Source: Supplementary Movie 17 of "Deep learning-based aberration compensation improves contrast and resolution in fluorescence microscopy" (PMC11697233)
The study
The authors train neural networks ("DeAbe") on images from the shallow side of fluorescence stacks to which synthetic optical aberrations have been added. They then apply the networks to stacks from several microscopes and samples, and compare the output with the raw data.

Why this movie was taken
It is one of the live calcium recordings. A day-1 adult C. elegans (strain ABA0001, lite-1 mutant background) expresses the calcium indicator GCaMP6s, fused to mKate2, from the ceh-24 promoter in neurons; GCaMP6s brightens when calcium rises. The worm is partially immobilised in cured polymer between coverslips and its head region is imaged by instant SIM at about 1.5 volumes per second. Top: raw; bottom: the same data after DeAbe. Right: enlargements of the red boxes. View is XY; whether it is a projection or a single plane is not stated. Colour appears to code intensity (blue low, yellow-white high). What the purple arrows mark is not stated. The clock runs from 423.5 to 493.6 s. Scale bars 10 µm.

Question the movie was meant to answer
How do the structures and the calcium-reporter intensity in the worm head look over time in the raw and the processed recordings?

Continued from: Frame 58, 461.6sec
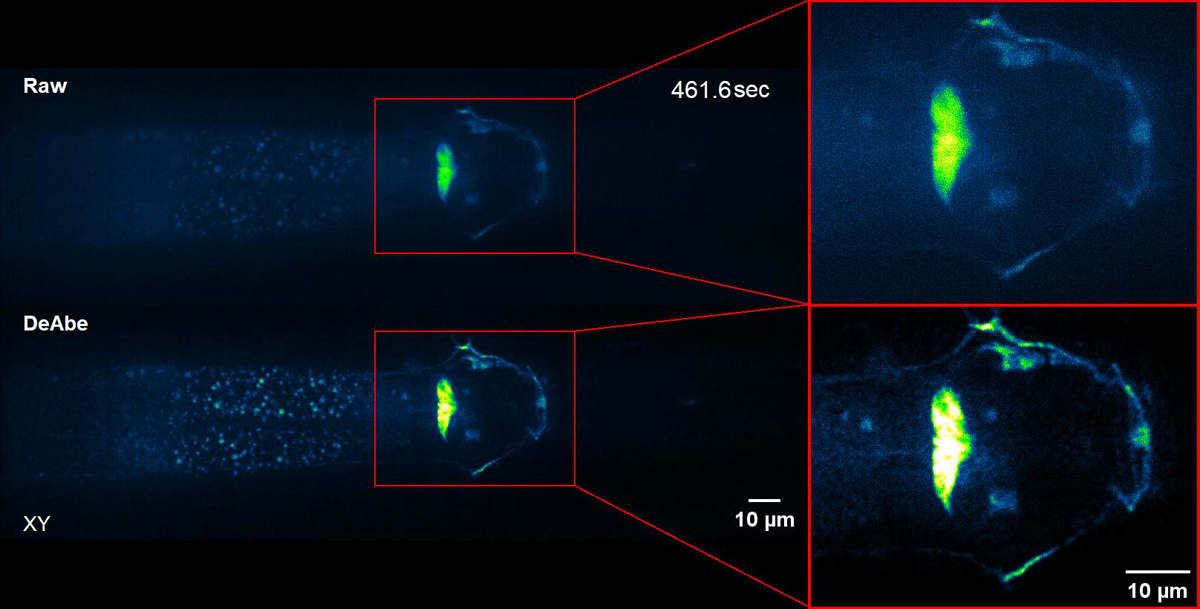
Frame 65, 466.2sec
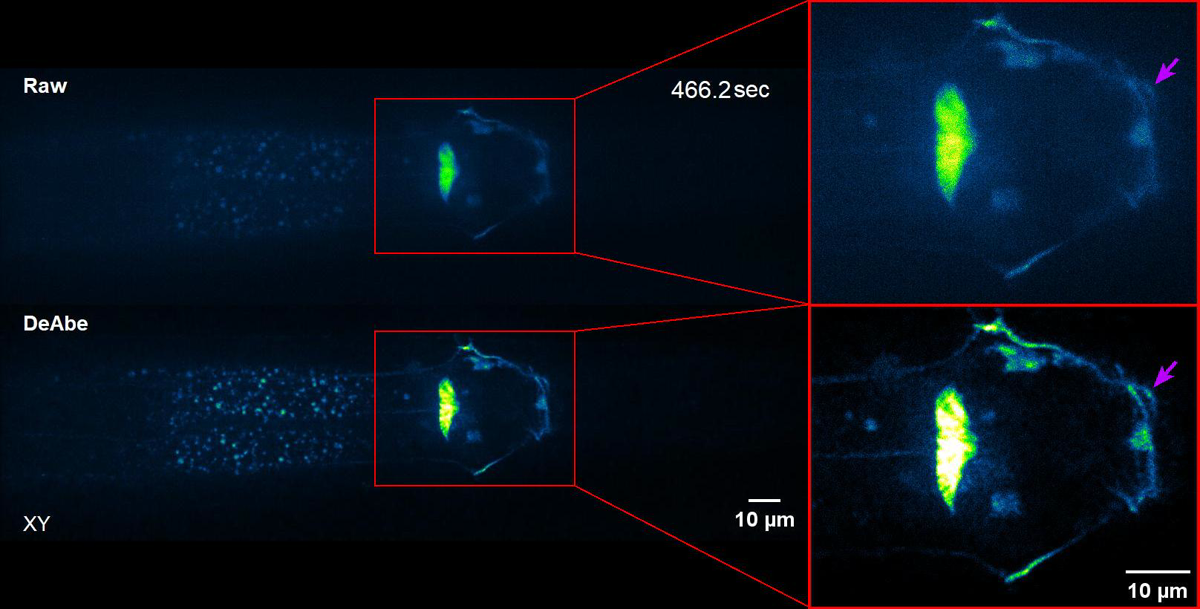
The intestine returns to rest, confirming that the fourth calcium rise failed: its last diffuse patch fades by about 462.2–462.9 s without recruiting the cells ahead. No fifth rise has entered by 466.2 s, as expected with entries about 11 s apart. If conduction is 2:1, the next should come near 469 s and run through, since the anterior cells will have had longer to recover. With little gut glow left, DeAbe shows the thin processes running back past the putative m8 more clearly.

At the bend of the nerve ring, two neurites that overlapped through 465.6 s separate at the arrow by 466.2 s. One volume is far too short for growth, and the outer strand shifts roughly 1 µm noseward while the adjacent soma-like swelling hardly moves. Slight tissue deformation or tilt, perhaps from pharyngeal or head muscle movement, probably parts them. A small calcium rise in one strand cannot be excluded, but the neurites and somata show no clear general brightening.

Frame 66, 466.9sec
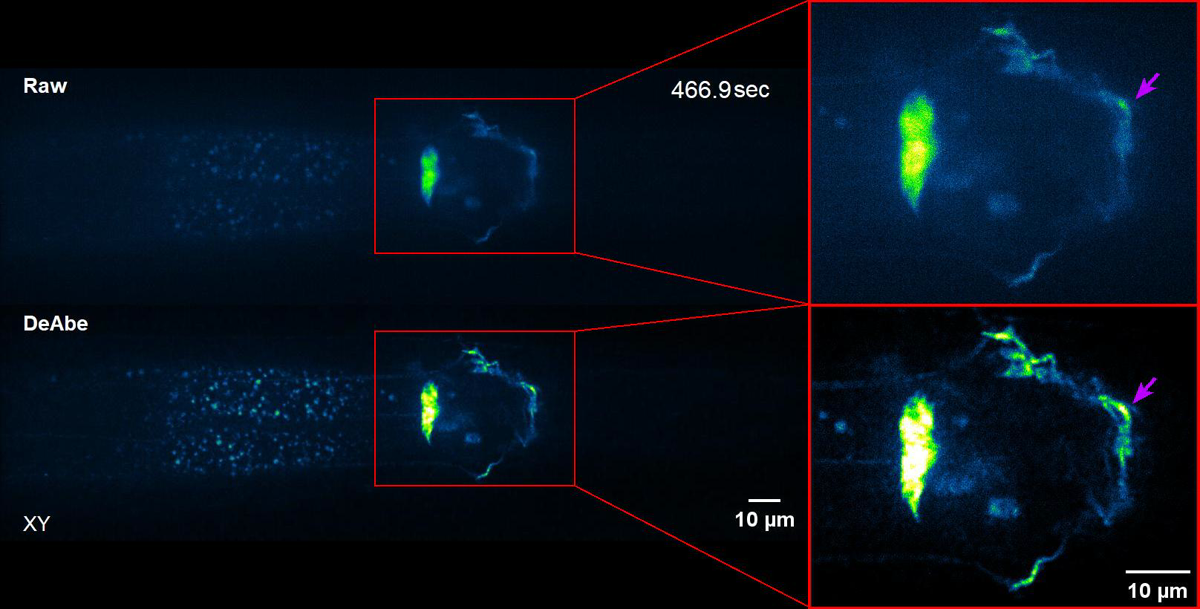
The pharynx probably jerks backward within the head, slackening the neurites wrapped around it. In one volume, about 0.7 s, the putative m8 moves roughly 6 µm toward the gut and the front of the nerve ring follows by about 3–4 µm. The outer bends of the arch and the somata beside the bulb instead keep their place or shift up to 1–2 µm noseward. The gut is dragged back a little, about 2 µm nearest the pharynx and 1 µm farther behind. This is local compression, unlike the earlier rigid sliding. Both flanks respond by buckling: the straight neurite on one side becomes wavy and the other folds into a kink beside its soma-like swelling, in raw data too. Head muscle contraction or pharyngeal retraction could do this; no gut wave is present, so a wave-triggered contraction is unlikely.

At the arrow the strands brighten in both versions. A calcium rise in a motor neurite is possible, but folding that stacks membrane, or a focus shift, would look the same. A diffuse patch also appears in the bulb just ahead of m8, probably because m8 tilts. The somata do not clearly brighten. The parting of strands at 466.2 s may have been the start of this deformation.

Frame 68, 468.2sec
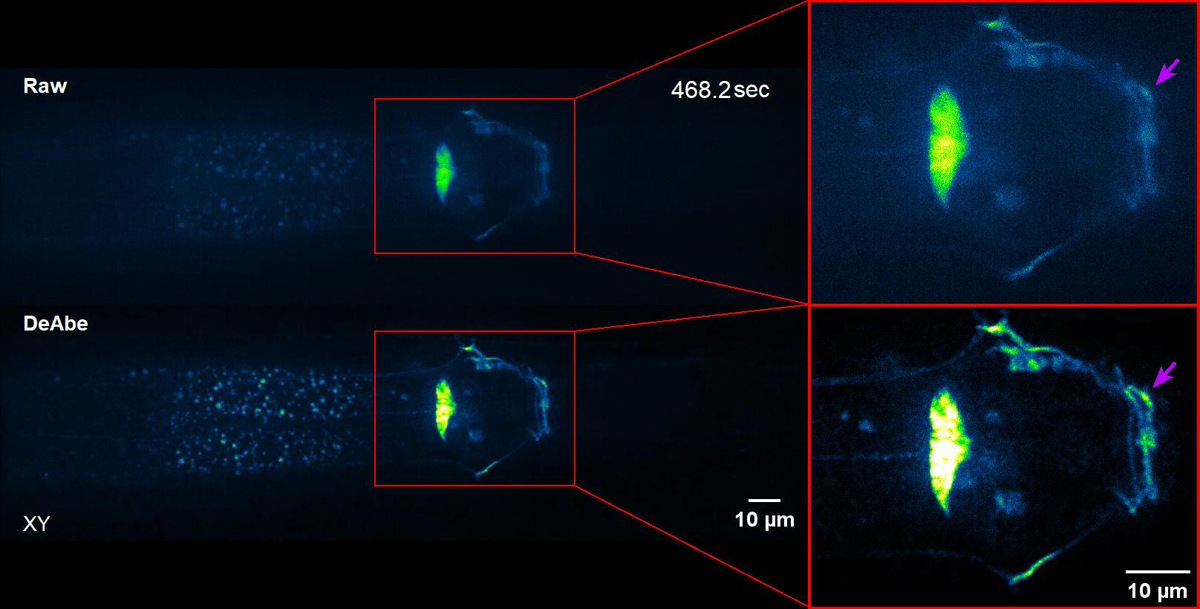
The pharynx springs back toward the nose, and the neurites pulled slack around it are drawn straight again. The putative m8 recovers about 5 of the roughly 6 µm it lost and the front of the nerve ring about 3–4 of 4 µm, over two volumes, so the return is slower than the jerk. The outer bends of the arch hardly move and seem to act as anchors. Between anchor and ring, the wavy neurite becomes straight and the kinked one unfolds beside its soma-like swelling. This reversibility shows that the neurites bent without lasting damage. Relaxation of the contracting muscle, with elastic recoil of the pharynx and its attachments, probably drives it.

At the arrow the strands dim as they extend, in raw data too, which favours folding or focus over a calcium rise as the cause of the brightening at 466.9 s, though a brief transient remains possible. The somata show no clear response, and no distinct fifth gut wave has entered yet.

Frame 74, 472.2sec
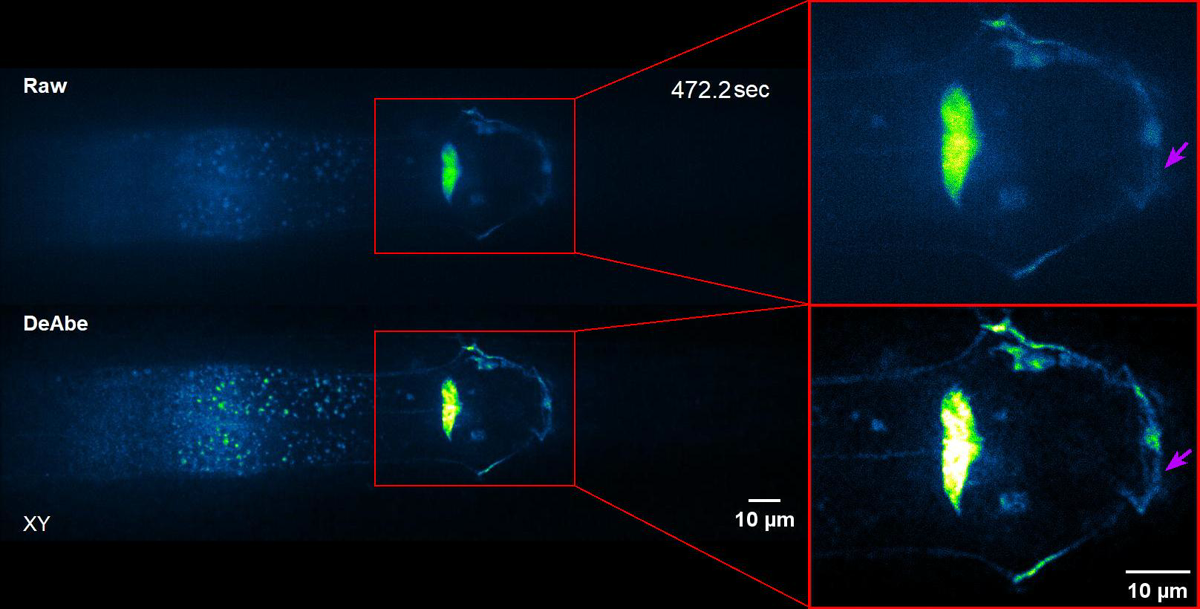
The intestine sends a fifth calcium rise forward on schedule, and this one begins in two places. A faint glow enters the rearmost gut from about 468.9 s, roughly 11 s after the last. By 469.6 s a separate glow has appeared about 40 µm ahead of it, at the rear edge of the granular zone, with a dark gap between them that fills by 470.9 s. Gut cells near where the fourth rise died may thus be excitable enough to release early, perhaps primed by IP3, although a path through cells outside the focal plane could look the same. From there the front advances about 4–7 µm per volume and is about 25–30 µm inside the granular zone by 472.2 s, while the gut behind it dims. It is slow here, as the third wave was. The alternation now favours 2:1 conduction, with gut cells needing more than one ~11 s cycle to recover IP3-receptor release, but this wave has not yet reached the front.

The pharynx completes its recoil: the putative m8 moves about 2 µm noseward, mostly by 469.6 s, and the flattened nerve-ring bend rounds out as its parted strands draw together. The arrowed region dims with this rearrangement, so it is not clearly a calcium change, and the somata remain steady.

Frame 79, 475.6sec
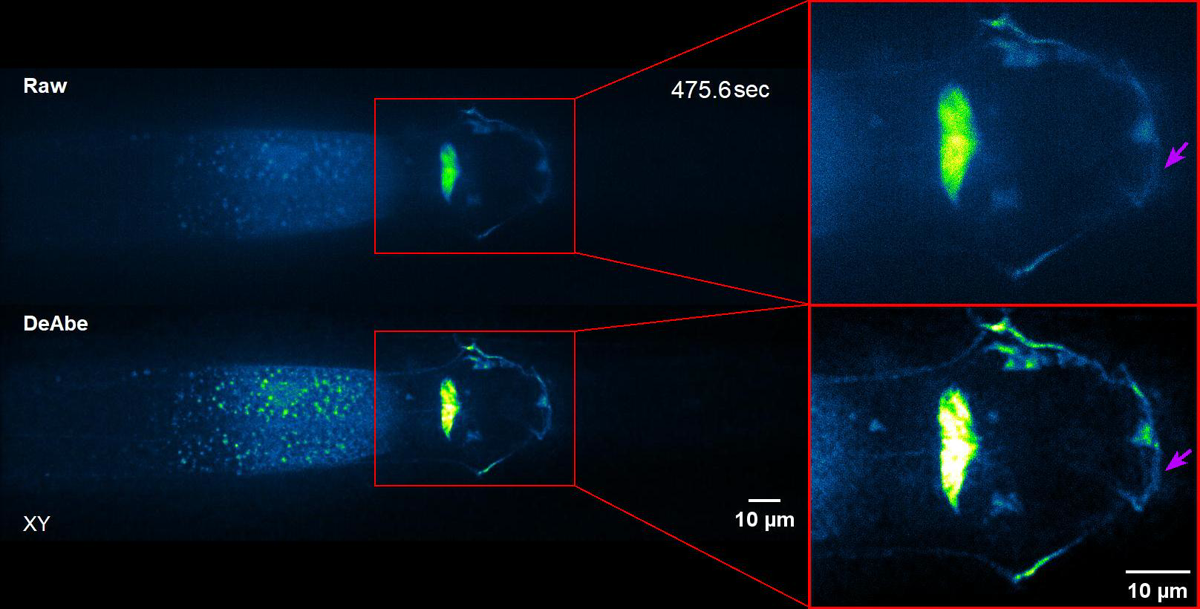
The fifth intestinal calcium wave gets through the slow stretch and reaches the anterior gut, as predicted by 2:1 conduction. Its front keeps moving, about 6–9 µm per volume to 474.2 s and then about 11 µm. The band weakens by about a quarter to 473.6 s, with a broad faint glow spreading ahead, then strengthens again and forms a bright, blunt edge by 474.9 s, while the gut behind it dims. This repeats the third wave's course and again suggests a small transfer through gap junctions followed by IP3-receptor release in the recruited cells. Rises one, three and five run forward while two and four stall, putting full waves only ~22–23 s apart, about half the usual defecation period.

By 475.6 s the front is about 15 µm behind the putative m8, with haze beyond it that is probably the start of int1's recruitment. A patch on one side of the granular gut brightens again, about 6 s after entry, hinting at a reproducible difference between neighbouring cells.

The neurites and somata show no clear calcium response, and the putative m8 stays almost in place.

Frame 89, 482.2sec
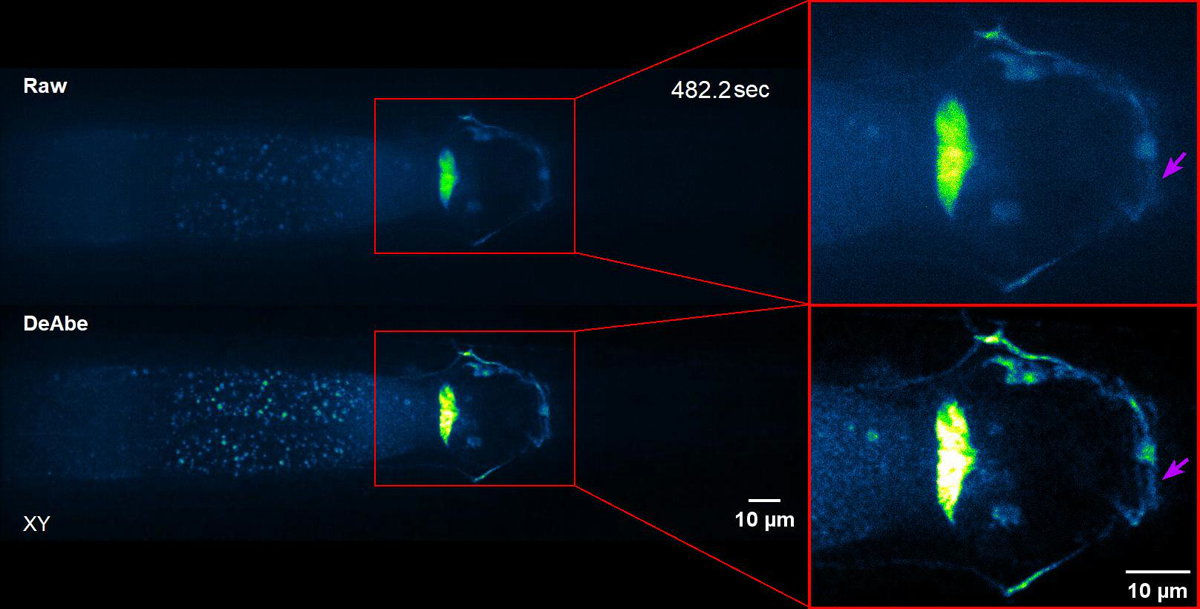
The fifth calcium wave completes its run and the intestine starts its next cycle. By 476.2 s the glow fills the foremost taper just behind the putative m8, so int1 is probably last again. This step takes about 1.3 s from the blunt edge at 474.9 s, the same as in the third wave. The one-sided patch fades by about 478.9 s, and the granular gut drains from the rear forward, as before.

A sixth rise enters by 479.6 s, about 11 s after the fifth, and its front is still about 10 µm short of the granular zone at 482.2 s, while the anterior taper is still faintly lit. If conduction is 2:1, it should stall among these recently active cells; that outcome is not yet visible.

As int1 lights at 476.2 s, gut, nerve ring and putative m8 all step back about 1.5 µm in one volume, then creep noseward again until 481.6 s. This could be a small contraction of the body behind, of the kind that follows gut waves in other work, but no such step accompanied the two earlier full waves. At 482.2 s the head swings sideways about 2 µm in one volume while the rear gut hardly does, which looks like a slight bend. No clear neuronal calcium change accompanies either movement.

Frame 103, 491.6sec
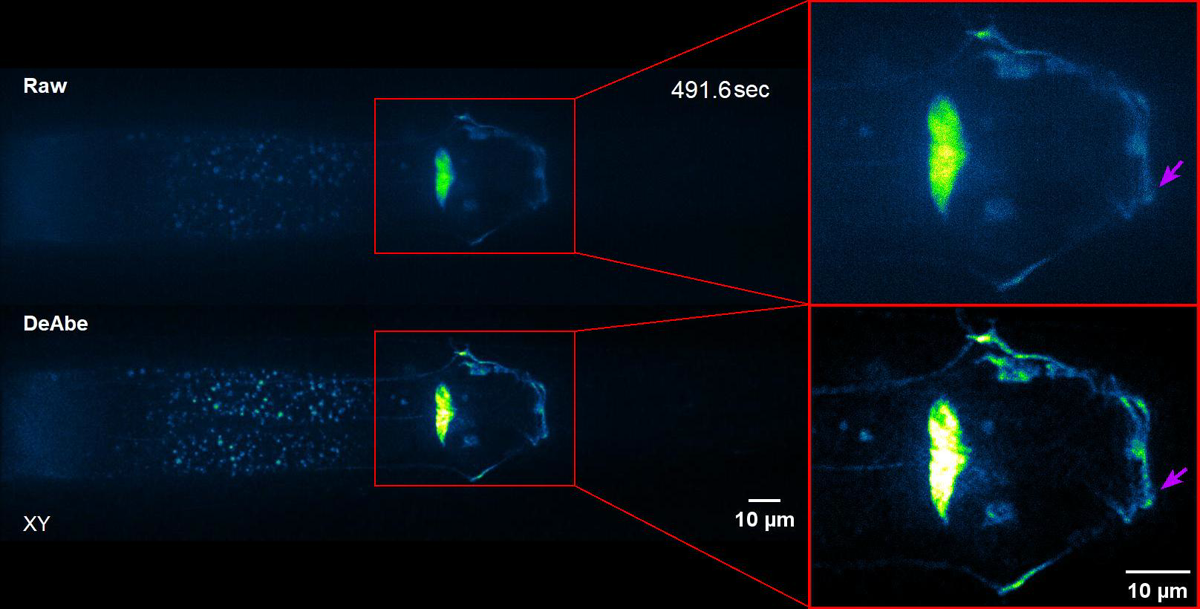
The intestine completes its third failed cycle, and the next is already starting. The sixth calcium rise gets only into the rear of the granular zone: by 485.6 s it is a faint patch there, and by 486.9 s it has gone. The cells ahead were still losing the fifth wave's glow, so incomplete recovery of IP3-receptor release probably stopped it. A seventh rise enters from about 490.3 s and fills about 25 µm behind a straight front by 491.6 s, again about 11 s after the last. Two-to-one conduction predicts that it should run through. With the anterior taper dark, DeAbe shows several thin processes running back beside and between the gut cells.

The paired signal in front of the nerve ring returns at 487.6 s and fades by about 489 s. It comes about 8 s after gut entry rather than 3–5 s, so a tight link to stalled rises looks less likely.

By 491.6 s the ring's strands part at the arrow, as they did just before the earlier pharyngeal jerk. The outer one shifts noseward and looks brighter, while the somata stay steady, so deformation explains this better than calcium.

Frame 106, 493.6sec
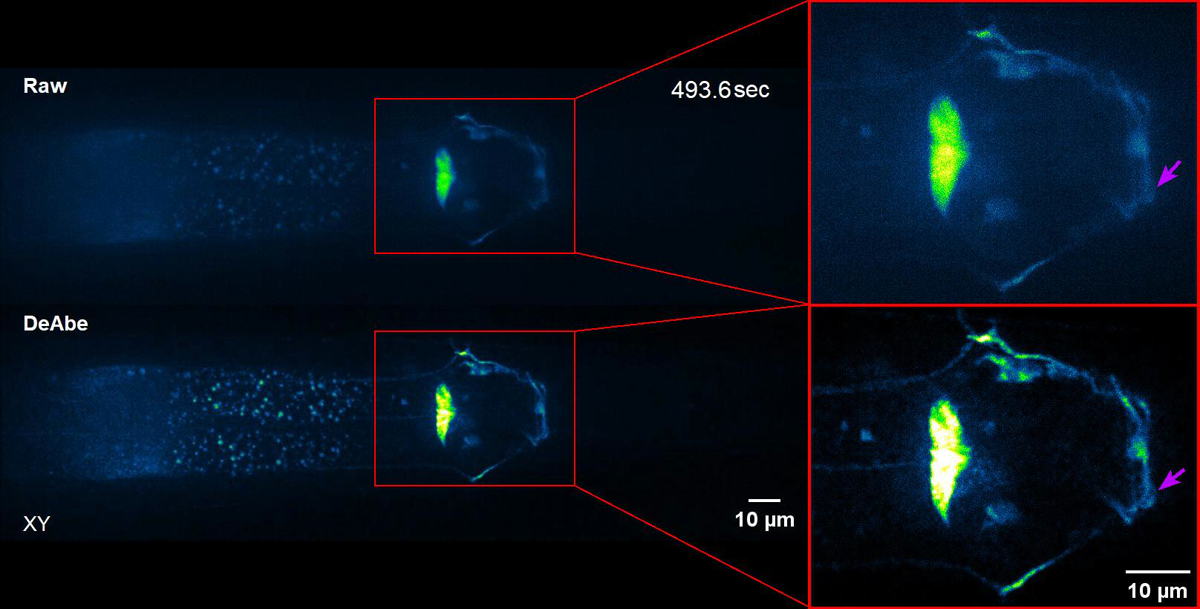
The intestine carries its seventh calcium rise as far as the edge of the granular zone, and the recording ends with the front still moving. The front advances about 10 µm in each volume from 491.6 to 493.6 s without slowing. Its glow strengthens near the front, including along the gut's side margins, while roughly the rearmost 20 µm dims, as expected if pumps clear calcium behind the band. At this point it is about half as bright again as the second, fourth and sixth rises were, and those were already fading here. The anterior cells have also had a longer rest, so 2:1 conduction still predicts a run-through, though this excerpt stops before the region where alternate rises died.

The ring's strands stay parted near the arrow. No pharyngeal jerk follows within the remaining 2 s, which is too short to tell whether the parting is an early sign of one. The brightness there fades by 493.6 s while the somata and putative m8 hold steady; slight deformation or focus remains likelier than neuronal calcium.

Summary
The ceh-24 reporter labels head neurons, probably SMD, SIA and SIB, whose neurites arch around what is probably the pharyngeal terminal bulb. It also labels a bright body, probably the m8 muscle. The clearest calcium activity lies behind them, probably in the intestine. Diffuse calcium rises began in the posterior about every 11 s, near 424, 435.6, 445–447.6, 458, 469, 479.6 and 490.5 s. The first, third and fifth advanced to the foremost gut cells, which lit last (429.5, 454.2 and 476.2 s). The second, fourth and sixth died about 75–80 µm behind the putative m8. The seventh was still advancing at 493.6 s; the longer recording of the same worm (Supplementary Movie 15) shows it reaching the front by about 500 s. Repeated IP3-driven release, spread through gap junctions and incomplete recovery could explain this alternation. The tissue slid roughly 18 µm noseward by 472.2 s and slipped back about 1.5 µm at 476.2 s. At 466.9 s the probable pharynx jerked backward about 6 µm, buckling the neurites, which had largely straightened by 468.2 s. The neurites and somata showed no calcium response separable from movement.

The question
The movie answers partly. Neurites, somata and the putative m8 keep their arrangement throughout, apart from sliding, the brief jerk at 466.9 s and a small sideways swing at 482.2 s. Raw data already show the main arch, the gut waves and the buckling. DeAbe lowers the haze, separates parallel strands (423.5, 493.6 s) and brings out faint processes running back beside the gut (440.9, 472.2 s). Reporter intensity rises and falls strongly in the gut in both versions (456.9, 472.2 s), while the somata drift down by less than 10% and the neurites by about 10–15%. The movie cannot show whether DeAbe preserves intensity quantitatively: the putative m8 is saturated in its display, no traces or aberration-free reference are given, and brightening near the arrows coincides with deformation.

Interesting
First, alternate gut rises stall. This could be 2:1 conduction, with anterior cells too slow to recover for an ~11 s rhythm. The alternation is clear over six rises, and the seventh fits it; the mechanism is a guess. Longer recordings of the whole gut with an intestine-specific indicator, in wild type and itr-1 (IP3 receptor) mutants, could test it, with lower light and freer worms to check for imaging or confinement effects.

Second, full waves differ in how they travel. The first ran at about 15 µm per second with one side of the gut ahead. The third and fifth slowed to about half that speed and dimmed, just ahead of where alternate rises die, before strengthening. The fifth also lit at two separate places before joining up. Poorly recovered cells or gap junctions between cell rings may set these delays. The slowing is measured, the cell boundaries unproven. Faster imaging with marked gut membranes, and inx-16 (gut innexin) mutants, would test this.

Third, neurites buckle within one volume and straighten within two, so nerve-ring axons may tolerate sudden slack as the pharynx moves. Strands of the ring part before the jerk at 466.9 s and again from 491.6 s, shortly before another retraction seen by 494.9 s in the longer recording, so the parting may be an early sign. The reversible bending is clear, its driver is not. Imaging pharyngeal and head muscle calcium together with the mKate2 signal would identify the driver and separate folding from neuronal calcium.

